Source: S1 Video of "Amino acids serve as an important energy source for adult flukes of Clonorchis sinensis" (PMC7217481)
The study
The authors keep adult flukes, collected from the bile ducts of rats infected 8 weeks earlier, in culture solutions with different nutrients. They ask what the worms can use as an energy source, and test the role of gluconeogenesis with MB05032, a compound known as a specific inhibitor of human fructose-1,6-bisphosphatase.

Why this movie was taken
It is one of eight videos comparing flukes in high, low or no glucose DMEM or in inorganic 1 × Locke's solution, each with or without MB05032. This one shows flukes in high glucose DMEM (25 mM glucose) without MB05032, at day 5 of culture at 37°C with 5% CO2. Single view, stereoscopic dissecting microscope; the matching still images are at × 32. No stain or fluorescent marker is described, so the colours are not a stated readout. 20 frames; the frame interval is not given and there is no scale bar or printed clock.

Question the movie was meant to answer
What are the body shape and motility of adult flukes after 5 days in this medium without the inhibitor?

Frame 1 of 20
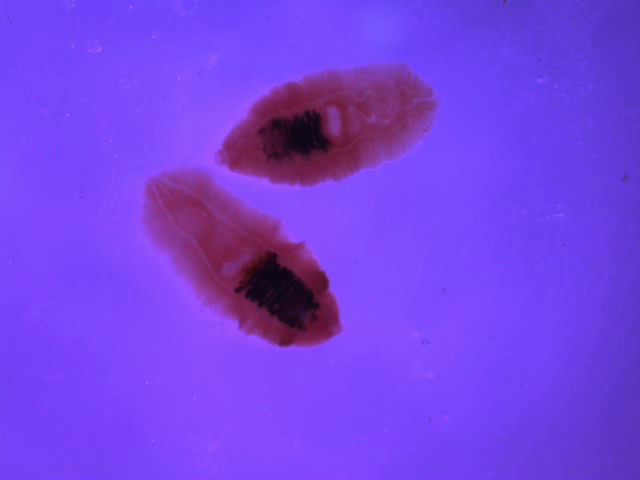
Two adult liver flukes are lying in glucose-rich medium, their bodies intact but broad, little more than twice as long as wide, and puckered at the margins, which suggests that the longitudinal muscle under the tegument is partly contracted. Each is a hermaphrodite. The dark transverse loops are the uterus, packed with tanned eggs, and the pale oval behind them is probably the seminal receptacle. That places the head at the uterine end, where the upper worm shows a small terminal knob, likely the oral sucker. In the lower worm a small pale patch at the front of the uterus is probably the ventral sucker or seminal vesicle, and the dense knobs on both flanks are probably the front of the vitelline glands. Behind lies the translucent region that houses the testes, and the paired pale tubes converging toward the tail are most likely the blind-ended gut caeca. The lower uterus grades to brown beside the receptacle, as expected where the youngest eggs have not finished tanning.

Flukes normally move by opposing circular and longitudinal muscles against soft parenchyma. Other work shows that this species takes up glucose through transporters, most densely placed in the tegument, and lives largely on anaerobic glycolysis (PMC11253919). The experiment asks what fuels can sustain them, and whether making glucose by gluconeogenesis matters. This uninhibited, high-glucose culture is a well-supplied reference, in which external sugar should reduce that need. One frame shows intact form after five days but cannot establish motility; shape change over the coming frames will.

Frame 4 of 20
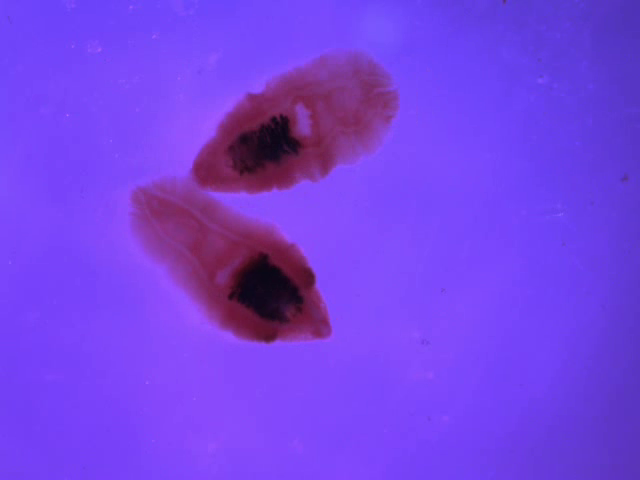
Both flukes are actively reshaping their bodies, so nerve and muscle still work after five days in this medium. In the upper worm the tail draws in first while the head hardly advances, which suggests longitudinal muscle shortening. The rounded hindbody then follows as the whole worm moves head-first toward its neighbour's tail, and the knob taken for the oral sucker is largely drawn in or turned out of view. The pale receptacle gains a crinkled edge, probably because the surrounding tissue is compressing it.

The lower worm works its regions separately. Its blunt forebody quickly becomes a cone although the head tip does not advance, because the midbody draws back behind it and the tail reaches slightly tailward. Circular muscle probably narrows the forebody while it is stretched from behind. The uterine loops bunch together by about a fifth of their length as the midbody shortens and widens. They are probably being packed passively, without egg release. Drift could carry a worm but not produce these regional changes. Sustained contraction needs ATP, so the worms still have usable energy, though movement alone cannot identify its source.

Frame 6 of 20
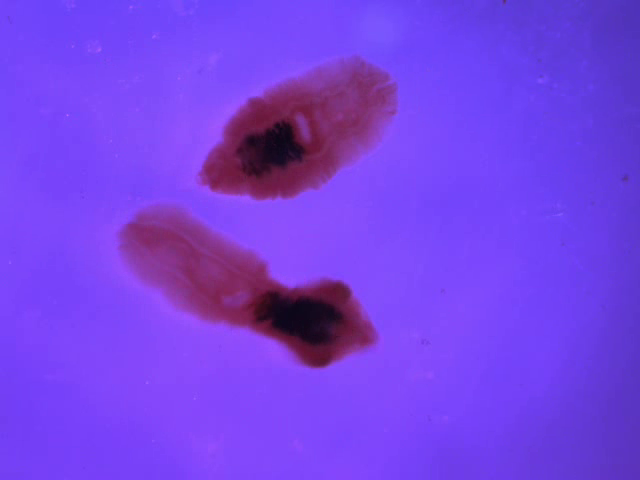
The lower fluke now extends by squeezing its middle. Its head first withdraws into a blunt end while the tail pinches to a point; then the tail rounds out and a sharp waist, little more than half the former width, forms just ahead of the receptacle as the forebody stretches forward into a cone again. The worm becomes about 15% longer. Circular muscle probably tightens at the waist. The soft parenchyma is nearly incompressible, so tissue is displaced into the longer forebody. The dense knobs on its flanks, probably vitelline gland, now stand out as side lobes between waist and tapered head. The bunched uterus is drawn out lengthwise through the waist with its eggs retained, which supports passive packing. A twist of the flat body could exaggerate the narrowing, and whether the waist travels as a peristaltic wave is not yet clear.

The upper fluke makes smaller changes: its head first narrows to a fine tip at its neighbour's tail, then draws back, shortening the body by under a tenth and showing the oral-sucker knob again. Its hindbody slims, and its receptacle loses its crinkled edge, so that compression was reversible. With this withdrawal and the lower worm's tail swinging away, the worms no longer touch. Alternating withdrawal and extension shows that their muscles can relax as well as contract, with no sign of fixed, spastic shortening.

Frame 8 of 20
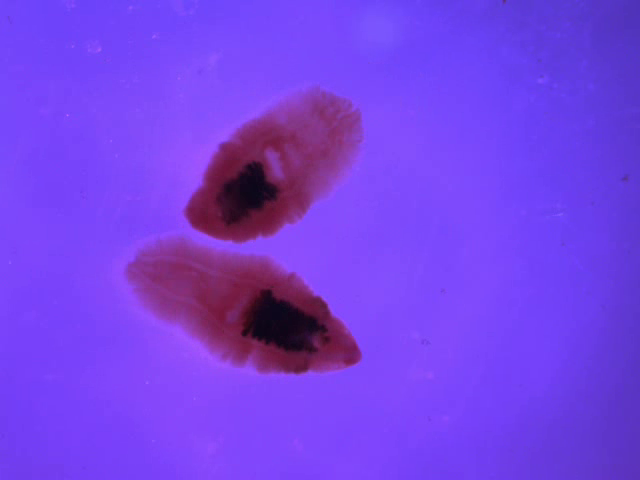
The lower fluke releases its waist and shortens, then lengthens again by about a tenth, showing that the constriction was a brief muscle contraction and not a lasting deformity. The middle broadens, the dense knobs beside the uterus settle back into the flanks, and the uterus changes from a drawn-out mass to a compact block with scalloped loops before lengthening slightly as the cone-shaped forebody reaches out. As the waist opens, the centre of the tail edge pulls inward into a deep notch, then pushes out to a rounded end. Local longitudinal muscle probably retracts the tail, although a fold of the flat body could look similar. The waist is not seen travelling to the tail, so a peristaltic wave remains unproven.

The upper fluke first stretches its forebody while its tail stays almost in place, spreading the uterine loops; then its body shortens, its head blunts and its tail is drawn forward. This resembles a crawling cycle, but sucker attachment cannot be seen, and drift may contribute because both worms shift sideways together. Repeated reversal fits working nerve–muscle control.

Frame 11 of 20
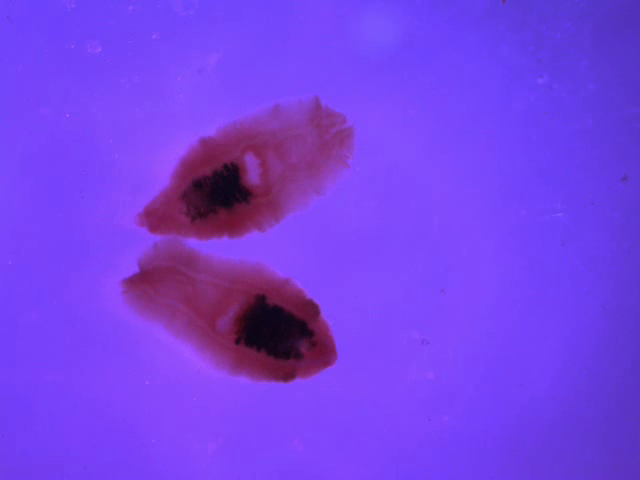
The upper fluke reaches forward in stages, and its front end moves much farther than its tail. First the forebody narrows and lengthens, pushing out a round terminal knob that again fits the oral sucker, while the pale receptacle stays nearly in place. Circular muscle probably drives this extension, pulling the packed uterus out into separate transverse loops. The midbody then follows, carrying the receptacle forward, before the head draws back slightly and the loops bunch again. The tail gains little ground, so this is mainly stretch and partial recoil, not a completed crawling step.

The lower fluke changes head and midbody together. As its head goes from cone to blunt end, the midbody moves up behind the almost stationary tip and the uterus lengthens by about a fifth, its loops separating; as the cone returns, the midbody slips back, broadens and packs the uterus again, before the head blunts once more. Tissue is therefore shuttled between forebody and midbody without net advance. Its tail edge notches again, now with a dark band running inward, suggesting doubled tissue; this strengthens the folding explanation, though muscle could cause the fold. The notch appears as the upper worm's head comes close, but a touch response is only a guess. Both worms still control body regions separately.

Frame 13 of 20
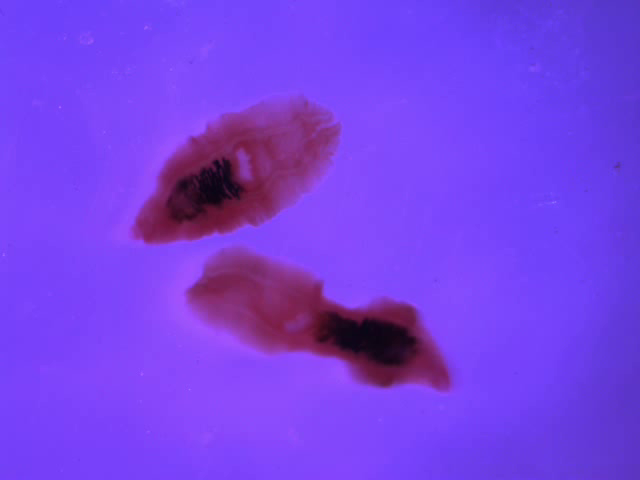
The lower fluke now makes what looks like a crawling step. First its tail draws forward much farther than its head advances, by about a quarter of body length, and the tail notch opens out; then the forebody shoots forward into a long cone while the tail follows more slowly, and the worm lengthens by over a third. Both ends gain ground relative to debris, even after one small jump of the whole view, so this is net head-first movement, not just stretch and recoil. Longitudinal muscle probably gathers the hindbody before circular muscle drives the extension, although a sucker anchoring the worm still cannot be seen.

The waist returns just ahead of the receptacle, again drawing the uterus lengthwise without visible egg loss. Its recurrence there suggests a repeated motor pattern, but its sudden appearance still does not show a travelling wave. A sharp shoulder behind it may be folded body wall.

The upper fluke changes more modestly: it first shortens slightly, packing its uterus, then its head reaches forward and the loops separate, while its tail moves less. Vigorous, reversible movement therefore persists, at different intensities in the two worms.

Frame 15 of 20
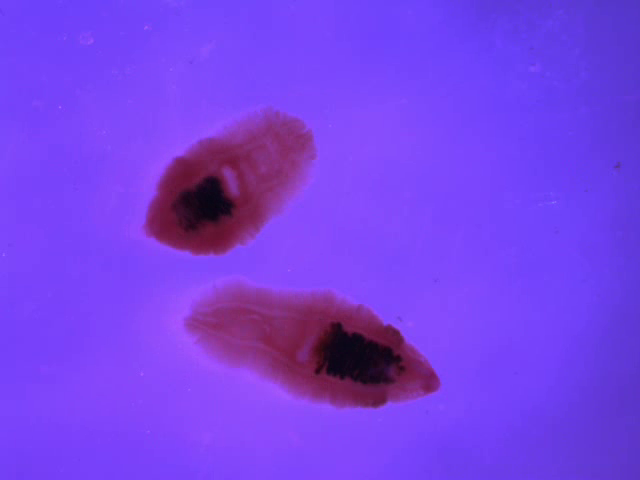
The lower fluke lets go of its waist, and the reach of the earlier step partly recoils. The forebody pulls back and widens, the uterus fills out into a broad block of distinct loops, and the whole midbody slips slightly tailward before shifting forward again. Net progress is therefore small, which suggests a weak or absent sucker grip. Short spikes of margin remain near the former waist on both sides and then smooth away, so the earlier shoulder was probably folded body wall. The tail notch also returns briefly and opens, and the relaxed hindbody shows its paired gut caeca clearly.

The upper fluke shortens from the tail first while its head holds its reach; then the head withdraws and the forebody becomes broad and dense. Longitudinal muscle probably shortens and thickens this region, packing the separate uterine loops into a compact mass. Its translucent hindbody and once more smooth-edged receptacle suggest that tissue behind has relaxed, so control remains regional.

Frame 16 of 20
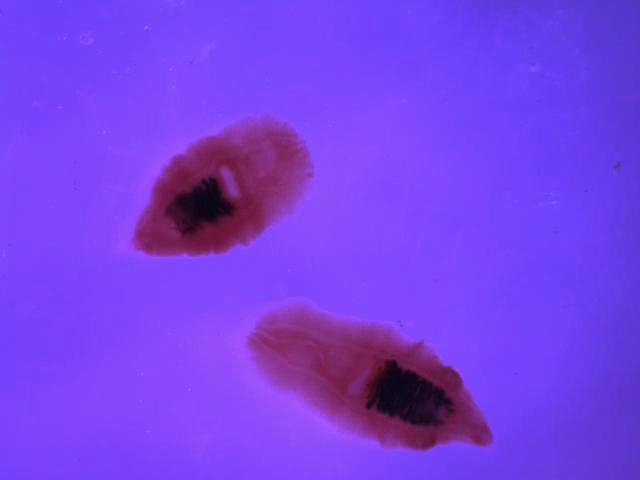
The lower fluke now moves its whole body head-first by roughly a quarter of its length while also turning. Head, uterus and tail all advance past stationary debris, yet overall length hardly changes, so this is real displacement and not stretch and recoil. It may have completed an extend-and-gather cycle between these frames, but neither the cycle nor any sucker hold is seen. A general current is unlikely because the upper worm's receptacle stays almost in place, but a local glide fits the unchanged body shape about as well as a crawl. The forebody tip narrows again, a small marginal pucker returns beside the receptacle, and the uterine loops stay broad and transverse, so no strong waist is acting.

The upper fluke pushes its blunt head back into a cone while its tail draws in slightly. Circular muscle probably lengthens the forebody as longitudinal muscle shortens the hindbody, which again shows regional control.

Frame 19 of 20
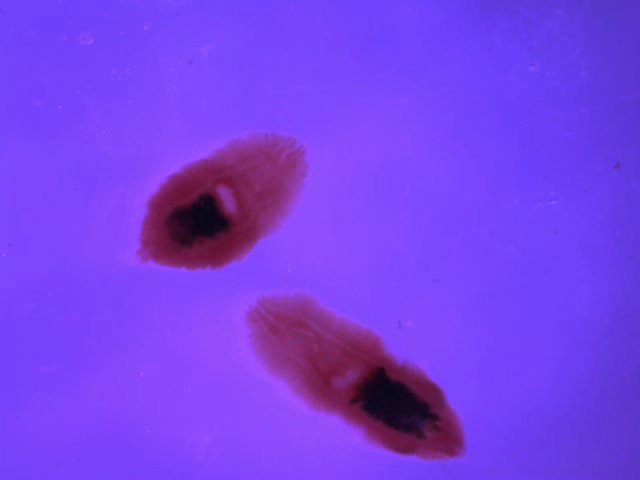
The lower fluke repeats its earlier shortening-and-reaching sequence but makes no net progress. First its whole body slips tailward, the tail farther than the head, so that it lengthens by about 7%; then its head withdraws into a blunt end and it shortens by about a quarter while the tail pinches to a point. Next the tail rounds out, a milder waist forms just ahead of the receptacle, and the forebody reaches out again, though not as far as before. The same order was seen before the first waist, so this is probably a repeated motor pattern. Tail pinch followed by waist would fit a constriction travelling headward, but no intermediate position is visible. The uterus packs into a block, then lengthens, without egg loss. The slip suggests that any grip behind the last advance was brief.

The upper fluke first lengthens, then gathers: its head pulls back into a broad, dense forebody, leaving a small knob that fits the oral sucker, while hindbody and receptacle move headward. Both flukes therefore still contract and relax vigorously.

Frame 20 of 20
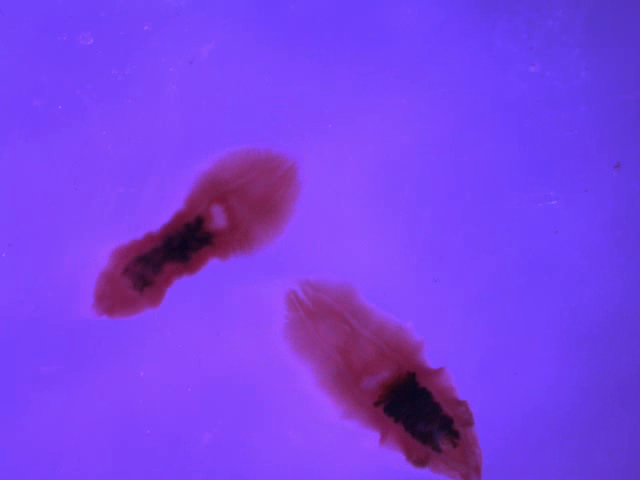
The upper fluke now performs the squeeze-and-extend movement seen until now mainly in its neighbour. Its broad, gathered forebody becomes a long, narrow column, little more than half its former width: the head reaches far forward while the tail follows only slightly, so the worm lengthens by more than a quarter. Circular muscle probably tightens around the uterine region, pushing tissue forward and perhaps also back into the rounded hindbody. The packed uterus is drawn out lengthwise without visible egg loss, and the receptacle is reshaped. Because both worms make this movement, it is more likely a normal motor pattern than one animal's deformity.

The lower fluke turns by about ten degrees and moves slightly head-first as its mild waist opens. Short spikes of margin stand out on both flanks beside the uterus, as when its stronger waist was released, while the uterus keeps its length and its loops become distinct. Its head reaches the field edge, so full length is uncertain, but it has not shortened.

After five days in high glucose without inhibitor, both flukes are therefore intact, flexible and vigorously motile. Their muscles still have usable ATP, but only the other cultures can show whether glucose or internal stores supply it.

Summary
Each fluke works as a muscular bag around soft, nearly incompressible parenchyma. Circular muscle probably lengthens the body and longitudinal muscle shortens it, while nerves control regions separately. In frame 1 both worms are intact, broad, puckered and of middling length. By frame 4 both are reshaping. The lower fluke forms a sharp waist and extended forebody by frame 6, releases it by frame 8, and repeats this by frame 13 and more mildly by frame 19. Its length varies by nearly 40% between its shortest and longest frames (12 and 17). Between frames 15 and 16 it moves head-first about a quarter of its length at nearly constant length. The upper fluke mostly reaches and gathers, then becomes a narrow column in front in frame 20. From first to last frame the receptacles, and so the midbodies, travel about 0.7 (upper) and 0.8 (lower) of a body length, mainly head-first, along paths roughly at right angles. One uniform current cannot explain both paths, but they share a sideways component to which slip or drift may contribute. The uterus is repeatedly packed and stretched without visible egg release. Real times are unknown because the frame interval is not given.

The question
After five days in high glucose without inhibitor, both flukes are flat, leaf-shaped and intact, with distinct internal organs and no fixed contracture or limpness. They are vigorously motile: waists form and reverse (frames 6, 8, 13 and 15), bodies gather and extend (frames 4, 11, 19 and 20), and both advance (frames 1 to 20, especially 15 to 16 for the lower worm). In the companion movies with inhibitor in high or no glucose, body outlines overlap more from frame to frame (0.85 and 0.90, against 0.74 here), which would mean less movement if the frame intervals match, which is not stated. The movie answers clearly for the quality of shape and motility in these two worms, but only partly for the culture as a whole. It gives no speed, contraction rate, absolute size, day-0 baseline or survival, and cannot show which fuel powers movement or whether gluconeogenesis contributes.

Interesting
First, the lower fluke's waist recurs just ahead of the receptacle, and the upper worm later narrows its uterine region. A preferred zone of circular contraction could be part of normal crawling. In other trematodes body-wall muscle is mostly better developed ahead of the ventral sucker (PMC4571110), whereas this waist lies behind the probable ventral sucker. I am moderately sure it recurs, but unsure whether it travels. Faster side-view imaging with sucker tracking, plus phalloidin staining of muscle, would test this.

Second, the lower uterus is brown beside the receptacle (frames 1, 16 and 20), while the front of the upper uterus looks paler (frames 1 and 13). This could mean that new eggs are still tanning and that front loops are partly emptied. I have low confidence, since thickness could mimic both, the ventral sucker or seminal vesicle may lie over the front loops, and no laying is seen. Daily egg counts, sectioned uteri and EdU labelling of germ and vitelline cells would help.

Third, the worms differ in vigour under shared conditions, perhaps through different energy reserves. The low-glucose companion movie likewise pairs a vigorous worm with a nearly still one, so individual variation may be large. Confidence is low with so few worms; track many individuals, then measure each one's glycogen and ATP.

